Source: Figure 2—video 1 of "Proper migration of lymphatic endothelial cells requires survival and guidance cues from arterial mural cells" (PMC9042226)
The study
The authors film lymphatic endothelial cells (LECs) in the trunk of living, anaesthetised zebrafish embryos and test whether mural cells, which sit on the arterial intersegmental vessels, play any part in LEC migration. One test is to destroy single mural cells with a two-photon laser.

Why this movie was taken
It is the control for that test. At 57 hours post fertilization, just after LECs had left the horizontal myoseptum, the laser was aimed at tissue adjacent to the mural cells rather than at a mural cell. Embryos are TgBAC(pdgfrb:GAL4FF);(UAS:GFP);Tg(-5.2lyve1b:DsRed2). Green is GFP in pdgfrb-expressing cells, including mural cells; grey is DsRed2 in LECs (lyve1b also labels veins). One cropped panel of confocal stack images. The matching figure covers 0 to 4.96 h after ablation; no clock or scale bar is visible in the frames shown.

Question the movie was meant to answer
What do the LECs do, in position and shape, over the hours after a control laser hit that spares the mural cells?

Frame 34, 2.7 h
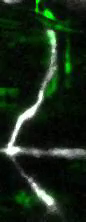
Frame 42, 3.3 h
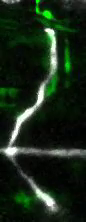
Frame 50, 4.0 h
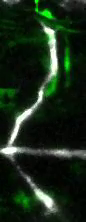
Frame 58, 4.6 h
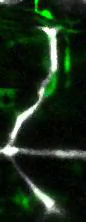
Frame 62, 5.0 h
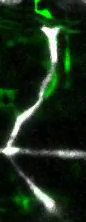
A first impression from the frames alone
The LEC front flattens against the line of transverse GFP-positive cells and tests several directions in turn. Seen: the front stays at this level for over two hours while DsRed2 accumulates. It makes a foot to one side by about 3.0 h, sends a thin process obliquely up across the line at about 3.7 to 4.1 h and loses it, then extends along the line to one side and finally to the other, ending as a wedge whose broad flat edge follows the line. Established knowledge: dorsal LECs later form a longitudinal vessel. Inference: these cells, or a tissue boundary they mark, may act as a stop or turning cue. The thin process crossing the line argues against an absolute barrier to protrusions, leaving a limit on the cell body or a local holding signal.

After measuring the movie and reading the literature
Lymphatic sprout stops rising and branches sideways
In one control segment a climbing lymphatic sprout stops rising near the top of the trunk and puts out one foot and then a second, most likely starting the known dorsal lymphatic vessel; nothing here tests whether the nearby green cells stop it.

The key tests cannot be run here. This embryo has no arterial label, no movie opened removes the transverse green cells, and the images are projections without depth. The cause of the stop is therefore untested.

What is seen, in one sprout: a lymphatic endothelial cell climbs beside the artery until about 2.9 h, then its tip stays within rows 25-29 for two hours. It gains only about 3 pixels relative to the green streak, so it slows strongly rather than halting. A left foot appears at about 2.6 h; substantial growth on the right comes after about 4.4 h; a thin up-left process is visible for three consecutive images, 3.6-3.9 h. Brightness in the upper segment rises, but part of that is more cell area entering the box. 

Two details are overstated. The process runs beside a green streak of similar direction and is not shown to cross it. The final flat edge slopes 1 degree, the neighbouring streak 15-20 degrees.

In the other movies, three sprouts reach this level and all three turn or put out a foot sideways, making four of four with the main one. The pattern varies: two of four become two-sided, one stays one-sided to the end at 17.5 h, and one film ends with a single foot. The closest match is an untreated embryo with labelled vessels. There the tip slows just under the dorsal longitudinal anastomotic vessel, extends left then right, and joins a continuous dorsal lymphatic vessel; it later also rises level with the vessel's lower edge, which argues against a fixed stop. 

I infer, at 85%, that the main sprout has arrived at the normal site of the dorsal longitudinal lymphatic vessel. The green-cell proposal remains possible but weak. In the one other movie with both labels, transverse streaks lie under the dorsal vessel early on, but they are faint by the time the sprout arrives. Laser injury is unlikely, since slowing and branching occur without it.

The source paper already shows this: Figure 2F has the foot at 3.30 h and the T at 4.96 h, Figure 2G shows dorsal vessels on both sides a day later, and Figure 4B another T. A modelling paper states the general behaviour. The passages I read do not describe the slowing or the order of feet. Those are small details from one sprout, and ablating the transverse cells with the dorsal vessel labelled would be the deciding test.

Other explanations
(1) The transverse pdgfrb+ cells are the necessary stop or turning cue: 0.08. For: they coincide in projection in the main movie (1 sprout). In fig1-video1 similar streaks lie beneath the DLAV, but early in the film; when the LEC arrives they are faint and the DLAV has drifted out of view, so simultaneous contact is not shown there. Against: position cannot separate them from DLAV, muscle edge or matrix; the final edge does not match the streak's slope; the test (ablation, depth) does not exist in the data.
(2) Laser or light damage stalls the sprout: 0.03. A similar slowing and branching occurs without laser in 1 of 1 sprout measured (fig4-video2), and this front stays active. 
(3) Top-of-stack or depth artefact: 0.05. Cells above stay visible and a process reaches higher, but a turn in depth cannot be excluded from a projection. 
(4) 'Testing several directions in turn' as deliberate exploration: undecided. One sprout; the left foot persists while the process is brief, which ordinary protrusion turnover also gives.

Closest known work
Nearest: PMC9042226 (source, opened): Fig 2F shows this same sprout and T shape. 
PMC6397306 (opened passages): says PLs migrate along aISVs and, on reaching where the thoracic duct and DLLV lie, migrate anteriorly and posteriorly to connect with others. Same behaviour in general terms; no order of feet, no pdgfrb cells. 
PMC7264274 (opened passages): pdgfra+ fibroblasts at the horizontal myoseptum supply Vegfc-processing factors; stromal guidance at another level. 
PMC7644104 (opened passages): pdgfrb:GFP weakly marks perivascular fibroblasts at 4 dpf, the pdgfrb:Gal4FF driver did not; bears only on what the faint cells may be. 
Left as new: only an undescribed detail in one sprout (about 2 h of slowing, left foot before right, one brief oblique process).

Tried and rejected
Repeated frames are encoding pairs; drift is small but not negligible against the plateau. Chroma bleed as the source of the oblique process: rejected for frames 46-50, where red and blue rise together; faint outlines around the bright GFP cell are bleed and were ignored. The automated GFP slope on the left locked on to two structures and was discarded. fig1-video4: LEC never reaches the dorsal level. General rule 'left then right' or 'always a T': rejected, since fig4-video10 stays one-sided. Other sprouts in the overview movies were not followed. Five searches on dorsal turning, DLLV formation or arterial/stromal guidance found no paper on pdgfrb cells as a stop cue; two chemokine searches did not return Cha et al. 2012, so it was not read.

